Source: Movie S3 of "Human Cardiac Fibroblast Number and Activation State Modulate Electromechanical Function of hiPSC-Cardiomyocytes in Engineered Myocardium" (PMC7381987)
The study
The authors mix human iPSC-derived cardiomyocytes with 0-15% adult human cardiac fibroblasts in collagen, cast them as 3D engineered cardiac tissues, and test how fibroblast number and activation state affect contraction and electrical behaviour.

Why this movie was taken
It is an optical mapping recording of a tissue with 15% added fibroblasts, labelled as spontaneous rather than paced activity; a companion movie shows a stimulated 5% tissue. The tissue is stained with the voltage-sensitive dye di-4-ANEPPS, at 37 °C, with blebbistatin to reduce motion. Single panel: the tissue is the diagonal strip, the black surround is background. Colour (black through red to orange) displays the dye signal; no colour key is given, so brighter probably, but not certainly, means more depolarised. The camera recorded 100 x 100 pixels over 1 x 1 cm at 1000 frames/s; playback speed, cropping and scale in this file are not stated, and no clock is printed.

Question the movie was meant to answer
Without pacing, where and when does the voltage signal change in the tissue, and how, if at all, does it spread?

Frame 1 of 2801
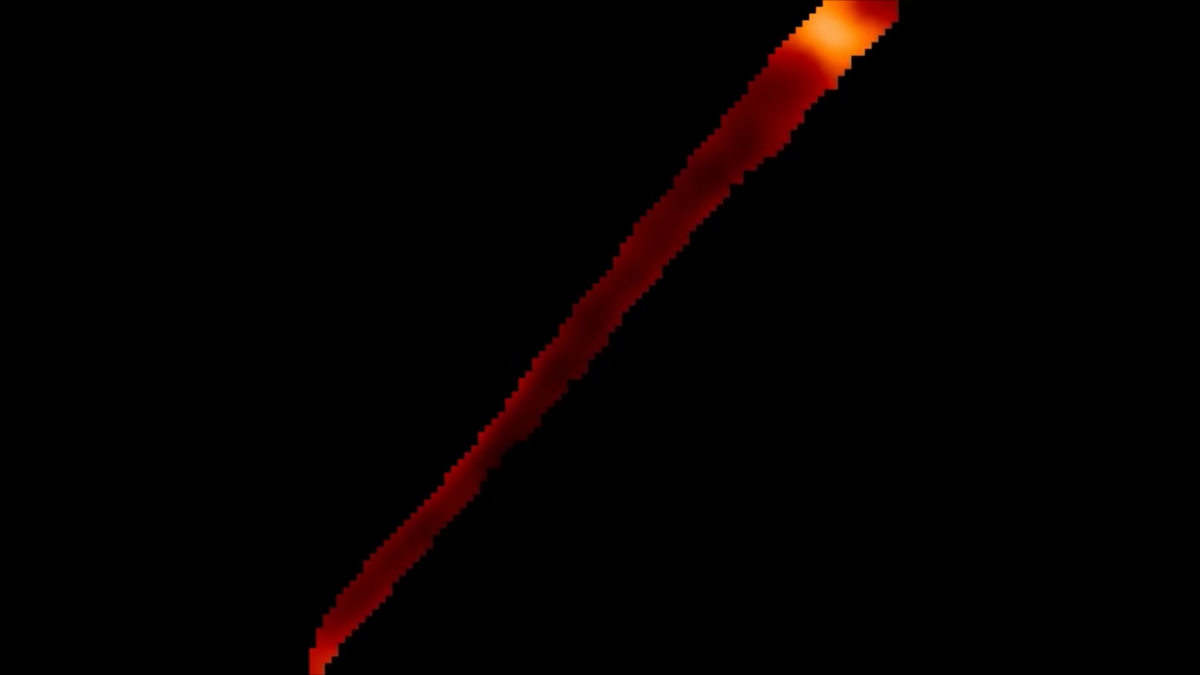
The tissue is a strip of collagen gel packed with human iPSC-derived cardiomyocytes, with adult cardiac fibroblasts added at 15%. The myocytes fire action potentials and pass current through gap junctions, so one spontaneously firing group can normally excite its neighbours as a wave. iPSC-derived myocytes are often immature, with little of the inward-rectifier current that holds resting potential steady, and so they can pace themselves. Fibroblasts do not fire, but in other preparations they can separate myocytes, load them electrically or pull their resting potential toward depolarisation, which may slow conduction or encourage ectopic firing. With no pacing, the recording asks where activity begins and whether it propagates. Di-4-ANEPPS in the membranes reports voltage, while blebbistatin uncouples contraction from excitation.

Most of the strip now appears to be near rest, with uniformly low signal along its length. A band near the wider end is much brighter and spans the strip, with dimmer tissue on both sides; if brighter means depolarised, these cells are probably active while the rest is quiet. One frame cannot separate a pacemaker focus from a passing wave, a lingering plateau or a fixed local signal offset. The weaker glow at the opposite tip and along the margins may be an edge effect.

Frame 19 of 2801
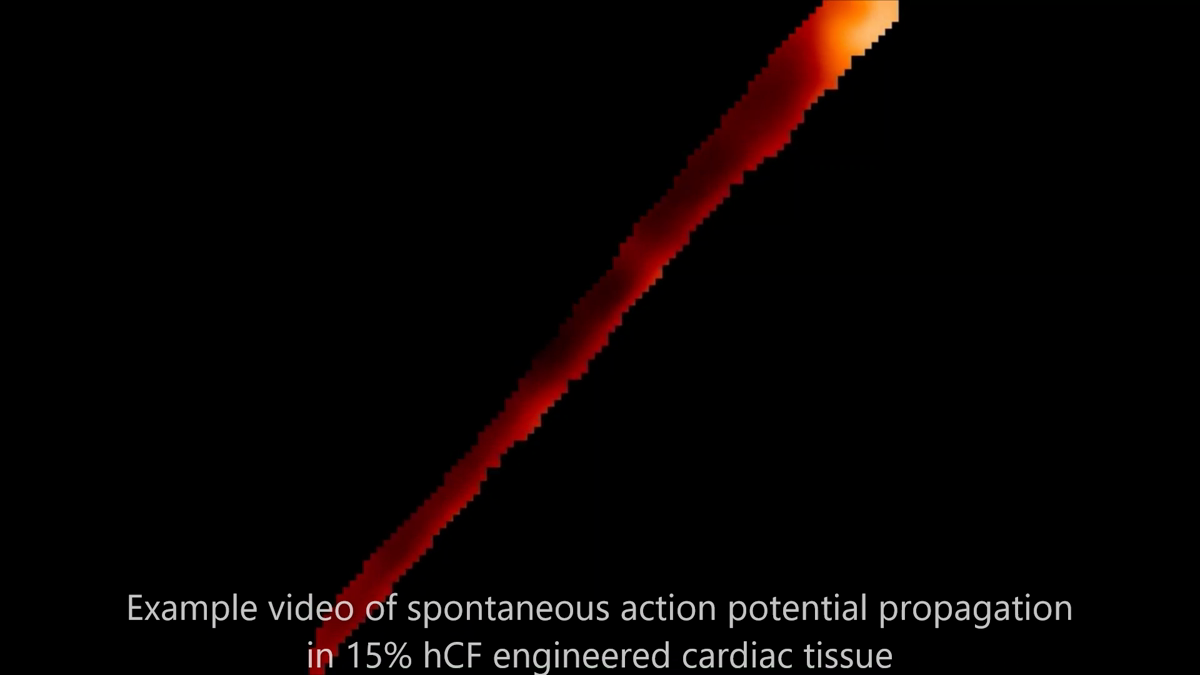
The myocytes at the wide end probably stay depolarised while the excited zone shifts outward within that end. The extreme end, dim before, is now among the brightest tissue, and the zone's inner border has drawn back slightly. A completely fixed signal offset is therefore less likely, but a small wave moving outward, cells there activating late, or slow local drift would all fit. No full-width front enters the body of the strip, so these cells are not visibly exciting the rest of the tissue.

In the narrow half, a weaker rise begins near the opposite tip and extends along one margin toward the middle, while the facing margin dims. Low-amplitude conduction along a side tract is possible. However, opposite changes on facing edges are also what slight sideways motion would give if blebbistatin left some contraction, so I would not call this an action potential yet. The caption says propagation, but these frames do not yet show it along the strip.

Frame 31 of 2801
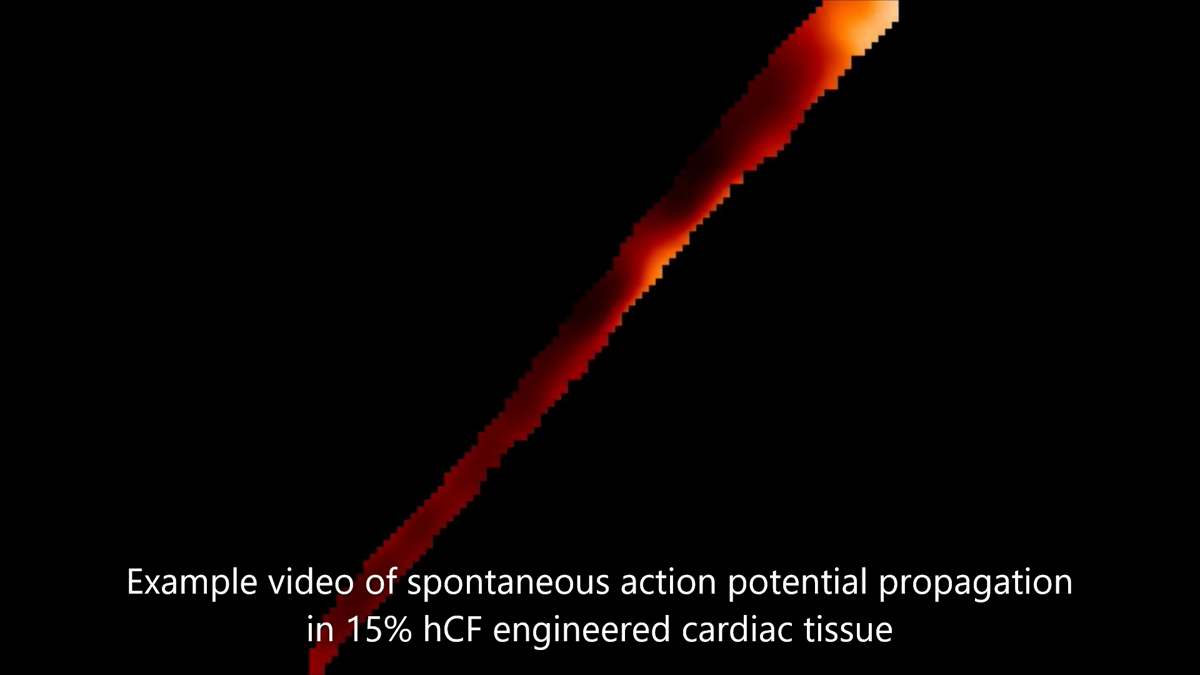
A second group of myocytes, on one margin about two-fifths of the way along the visible strip from the wide end, now probably depolarises. Its signal climbs steadily, stretches a short way along that margin toward the wide end, and weakly reaches across the strip. Darker tissue still separates it from the wide end, so a full-width wave from there is unlikely to have triggered it.

Meanwhile the side-tract rise in the narrow half fades as this patch strengthens. A weak excitation travelling up the margin and recruiting better-coupled myocytes would fit; so would an independent focus, or activity surfacing from deeper tissue. Sustained, local growth makes motion alone a weaker explanation than I suggested, but dimming along the facing margin nearby keeps it open.

The wide end stays bright with little change, which suits a long plateau or a persistent local offset better than a brief passing wave. Activity therefore looks patchy, though these frames cannot assign that to the fibroblasts.

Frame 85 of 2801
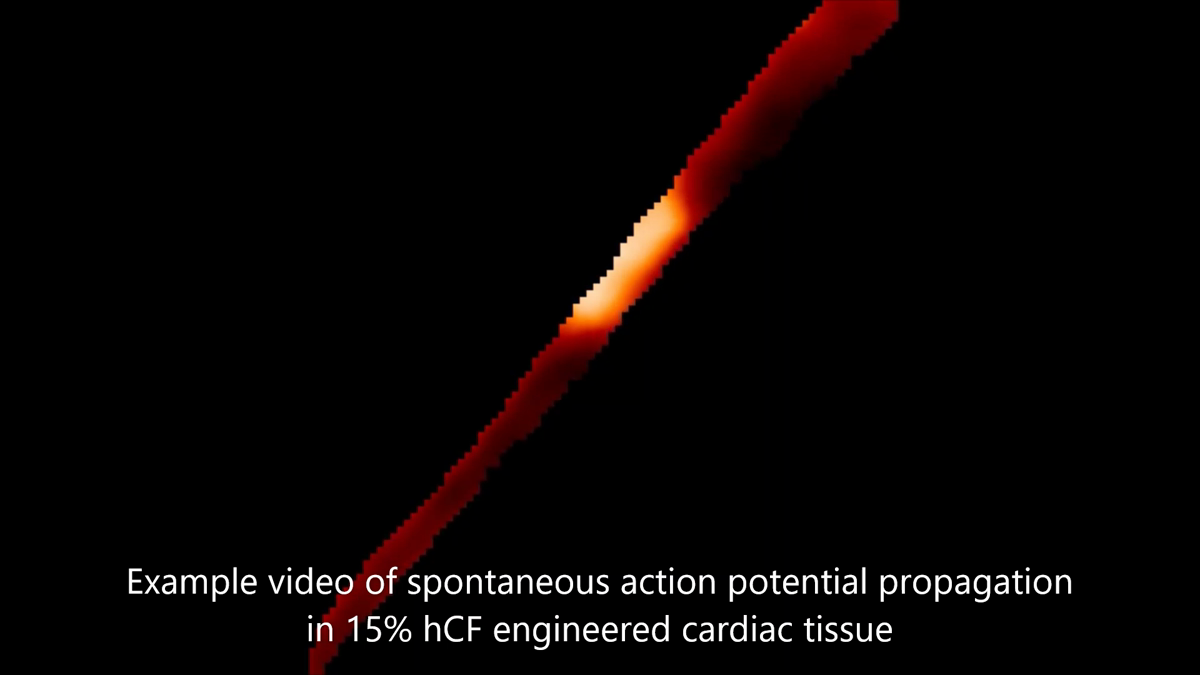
The second group of myocytes is now clearly active and probably recruiting its neighbours. The signal spreads from one margin until it spans the strip, then strengthens and lengthens both ways along it, as expected if depolarising current passes through gap junctions from a local source. The middle of the patch stays bright as its borders advance, so these cells are probably holding a plateau. Both borders creep forward and the tissue beyond stays dim, so this is slow, limited spread so far, not a wave along the whole strip.

Meanwhile the wide end fades almost to the level of its surroundings, probably repolarising; this argues against the fixed offset I had kept open there. No bright front links the two regions, so separate foci remain plausible.

The margin where the patch appeared now dims, which could be early repolarisation. But the same margin also darkens nearer the wide end, so sideways motion may contribute and may have exaggerated the apparent start at that margin.

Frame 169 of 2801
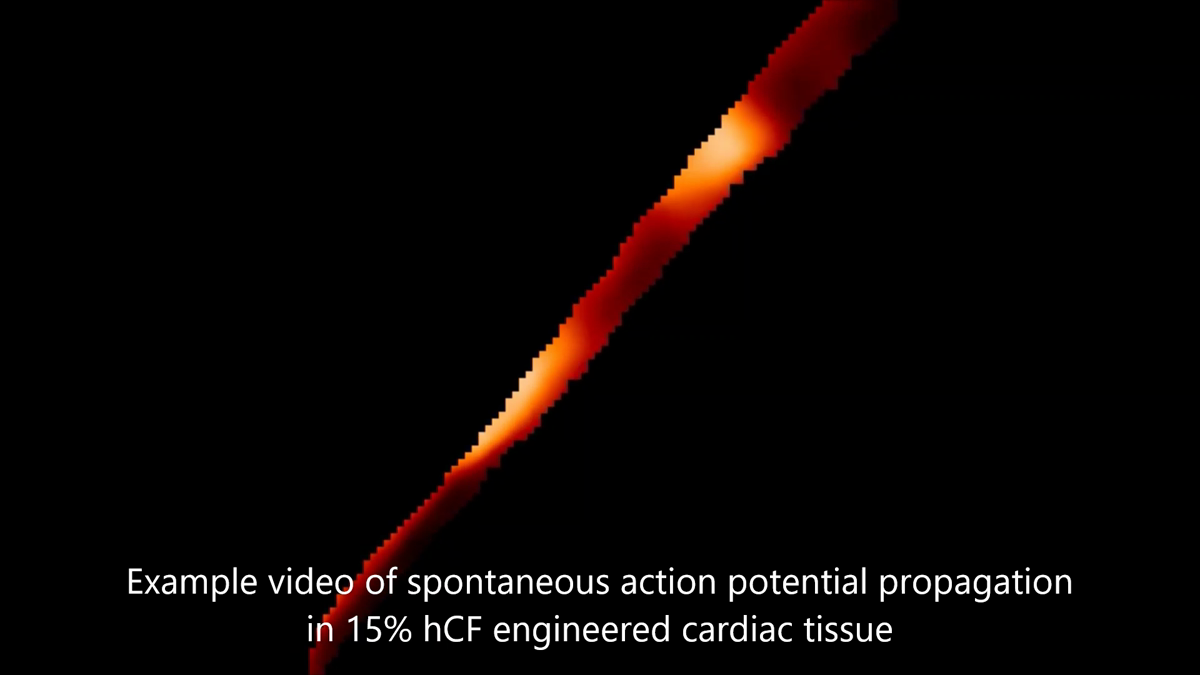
The second focus is now driving a propagating wave both ways. The excited patch opens in the middle and becomes two bands spanning the strip that move apart, one toward the wide end and one toward the narrow tip. Each front probably recruits resting myocytes through gap junctions, while the cells behind repolarise in the order they fired along the strip: the origin recovers first, then tissue progressively farther from it on both sides. That wake is probably briefly refractory, which would keep the fronts from turning back.

This corrects my reading of limited spread with a lingering plateau. The earlier bright wide end may also have been a previous wave leaving rather than a separate focus.

The excited bands are short relative to the strip, consistent with slow conduction or brief action potentials; fibroblasts could contribute, but one tissue cannot show that. In both bands and the quiet tissue, the brighter margin swings from one side to the other and back together, so sideways motion is likelier than the wave changing sides. The recovering centre likewise looks darker first on one margin, then on the other, so it does not show which margin repolarised first.

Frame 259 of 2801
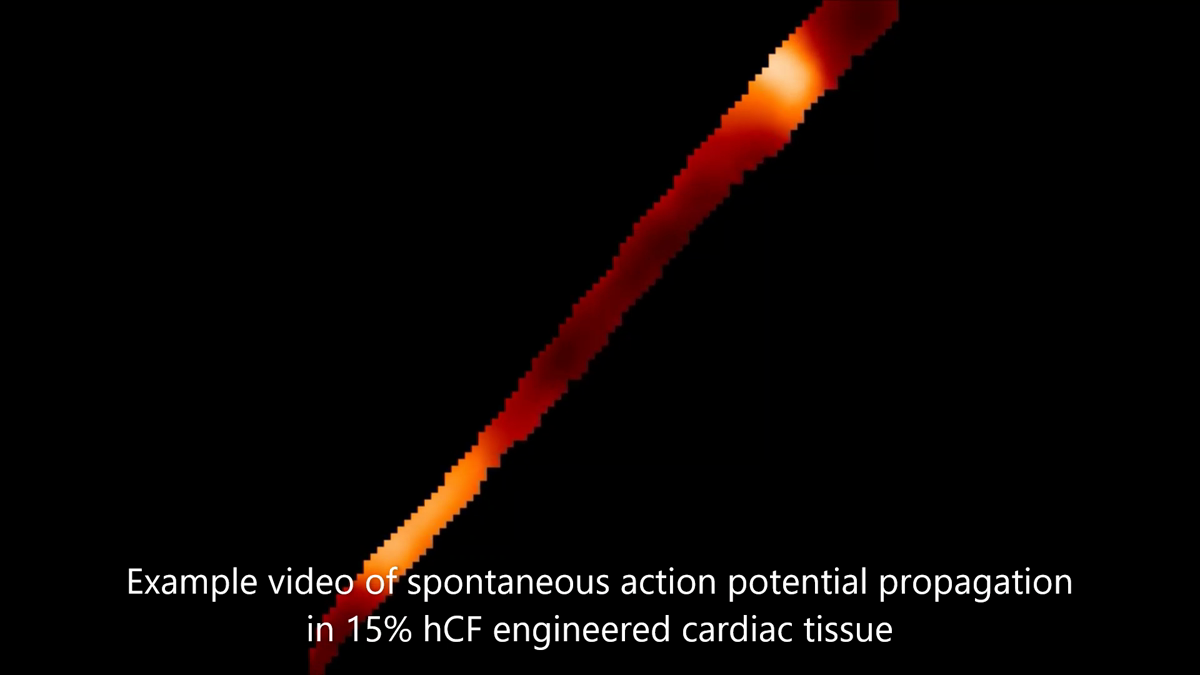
The two waves keep travelling apart, and each passes into tissue that was dim before it arrived, so myocytes are probably still being recruited cell to cell on both sides. The middle of the strip, including the site where this beat began, stays dim behind them: those cells have repolarised and no new focus has fired there yet.

The wave toward the narrow tip covers about twice the distance of its partner in this interval, and its excited zone lengthens by about a quarter. The wave nearing the wide end advances more slowly, and its zone shortens by about a third. At similar action potential durations, slower conduction gives a shorter excited zone and faster conduction a longer one. The widening tissue may load the front with more resting cells, or coupling, alignment or fibroblast density may differ locally; the movie cannot choose between these.

The band now sits near the wide end much as it did at the start, which strengthens the view that the opening signal was a previous wave leaving. The brief brightening along one margin fades again and probably reflects motion.

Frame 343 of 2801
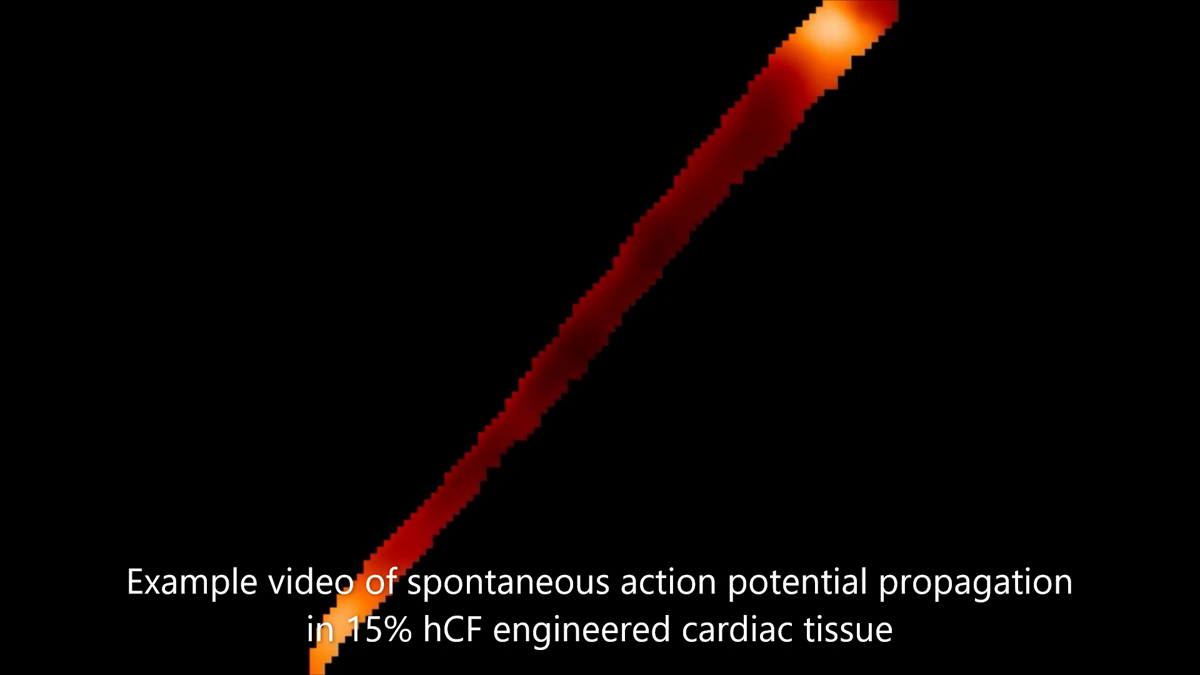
The tissue is finishing this beat: both waves run on to the visible ends, and the myocytes behind them return toward rest. In the narrow half, the front reaches the tip while the repolarising edge follows it, leaving only a short excited zone there. That edge again covers roughly twice the distance of its counterpart near the wide end, so the slower travel toward the wide end persists. Because the image edge cuts both ends, the waves could be leaving the view or dying out in tissue with nothing left to excite.

The starting site stays quiet, so its cells have probably had time to recover excitability before the next spontaneous discharge. A brief brightening along one mid-strip margin fades without spreading, which fits motion better than a new focus.

The pattern now resembles the one just before the focus fired, so the early glow at the narrow tip, which I called a possible edge effect, may have been a previous beat's other wave leaving. If one pacemaker repeats, it should fire again soon.

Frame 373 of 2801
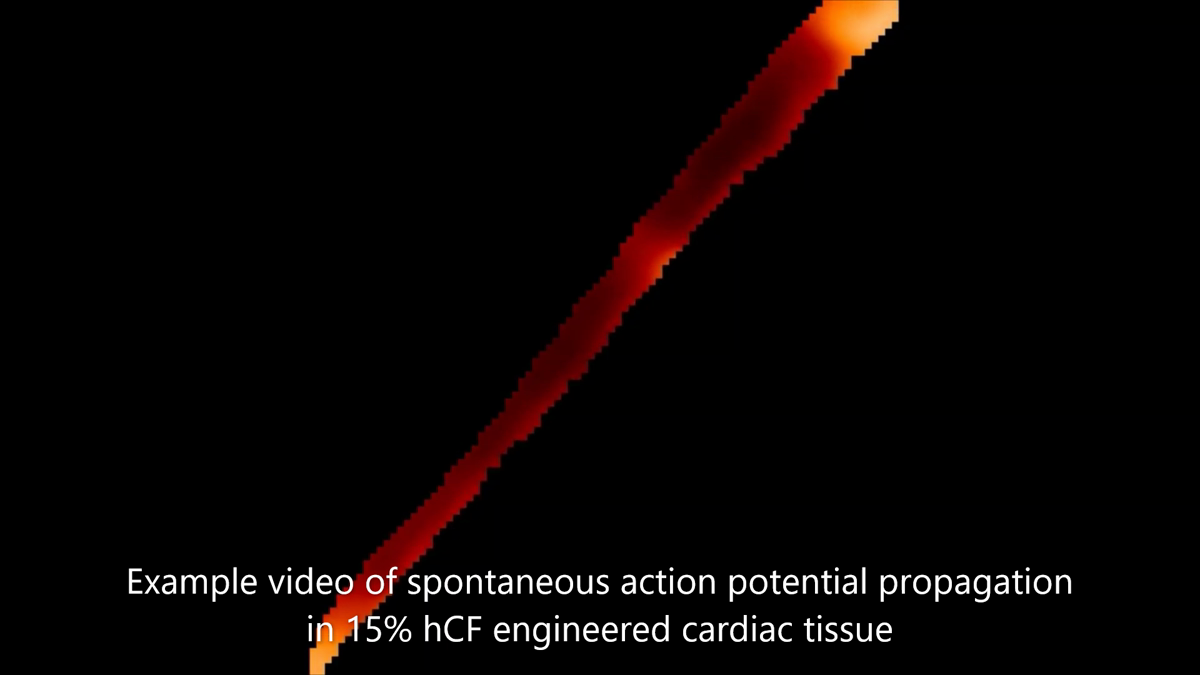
The pacemaker group has probably begun another beat: myocytes on the same margin, roughly two-fifths of the way from the wide end, depolarise again after the body of the strip has rested. Their signal rises first as a faint streak along that margin, then concentrates into a bright spot that reaches weakly across the strip. Dim tissue separates it from both ends, so neither departing wave visibly returned to re-excite it; self-firing fits better than reentry, although a route through deeper tissue cannot be excluded. The facing margin dims as the streak appears, so motion probably exaggerates the early part.

The previous beat is still leaving. Excitation has reached the wide end's visible limit, while the narrow tip keeps only a short remnant as cells behind it repolarise. This repeats the opening pattern, supporting my reading of that glow as an earlier beat's two waves. Conduction to the ends therefore takes nearly a whole pacemaker cycle.

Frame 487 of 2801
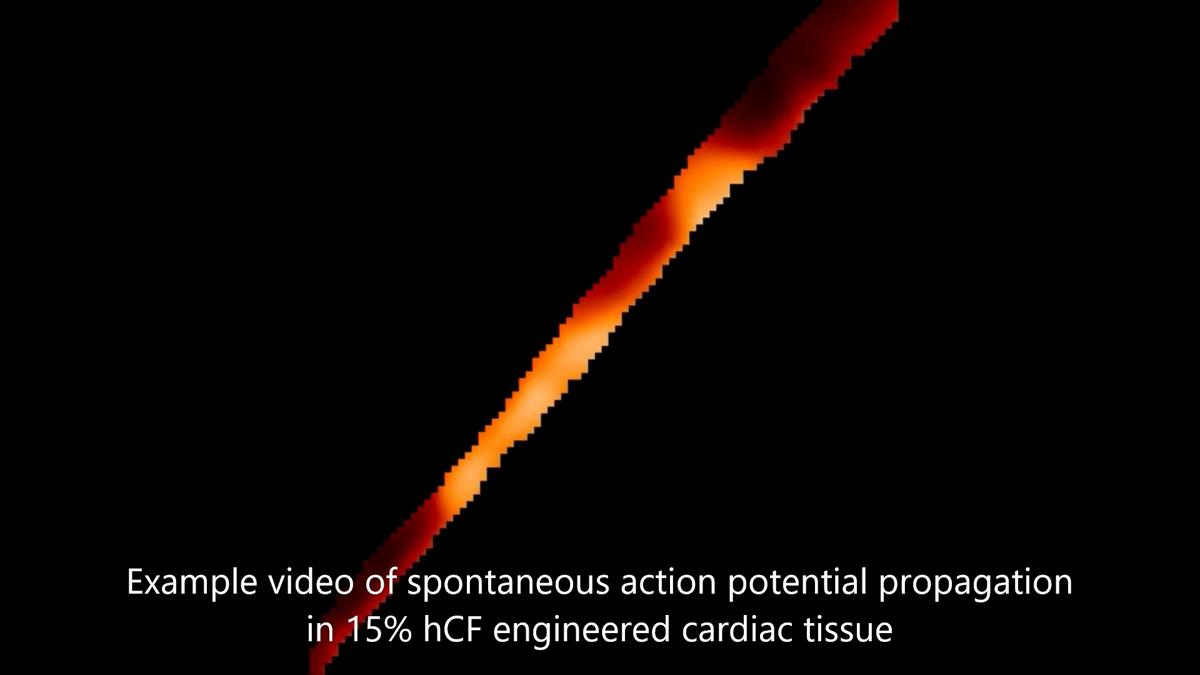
The myocytes now have a second activation site, so the single-pacemaker picture I leaned on is incomplete. The pacemaker's new beat first spreads both ways and splits as cells at its origin repolarise, much as before, while the last beat's glow fades at both ends. Then, ahead of the wave heading for the narrow tip, cells along the opposite margin brighten and form a patch spanning the narrow half, with dim tissue between it and the oncoming wave.

The gap then fills, leaving one long excited zone. The facing fronts have probably met and cancelled because each has refractory cells behind it. That length reflects merging, so it need not mean longer action potentials or faster conduction.

Motion may exaggerate the first streak, but hardly explains a persistent full-width patch. An independent focus fits; so would early breakthrough from a faster, deeper path. The front toward the wide end still travels alone.

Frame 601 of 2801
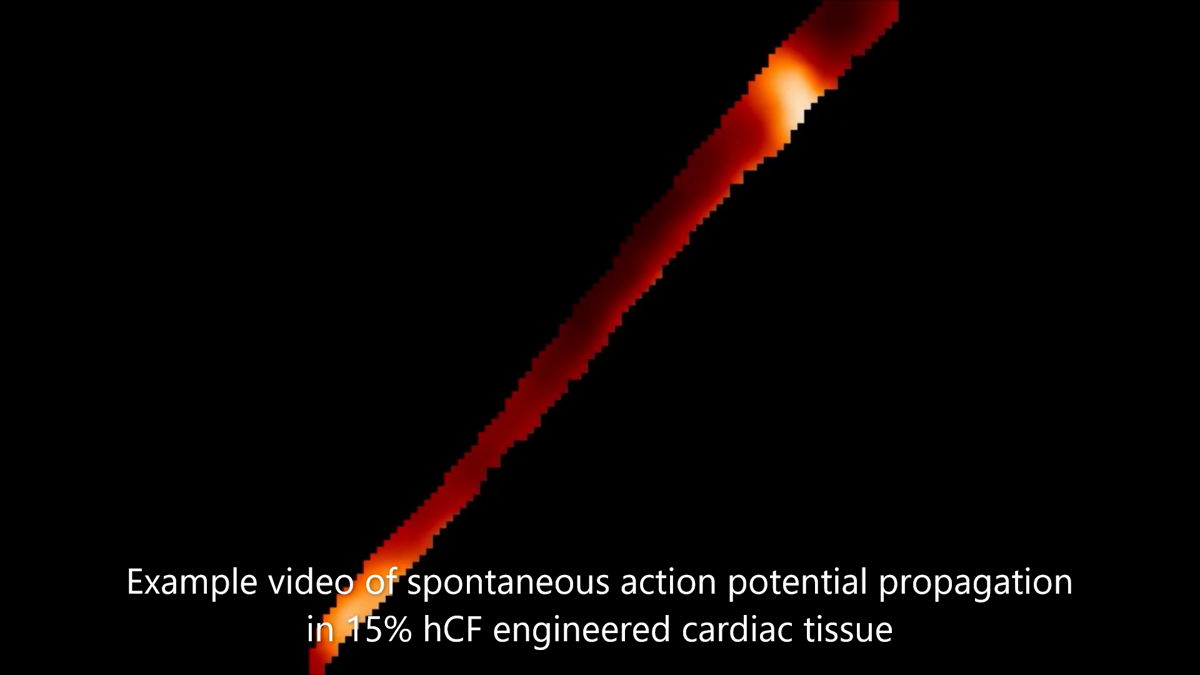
The tissue ends the merged excitation much as two colliding waves should. In the narrow half, the myocytes nearest the pacemaker repolarise first. Signal then dips within the long excited zone, probably where the second site fired, leaving an inner remnant that shrinks and fades in place while one band continues toward the narrow tip. Cells where fronts meet are activated last, so they should recover last. This supports mutual cancellation, though locally longer action potentials could also leave such a remnant.

The surviving front nears the tip roughly 230 frames after the pacemaker fires, about 55 frames sooner than the previous beat's 285 or so. Starting partway along would provide that head start, whether from an independent focus or deeper breakthrough.

The partner wave still moves more slowly toward the wide end, its brighter side swinging with probable motion. The mid-strip is dim and recovering; its faint marginal glow is not yet a new beat.

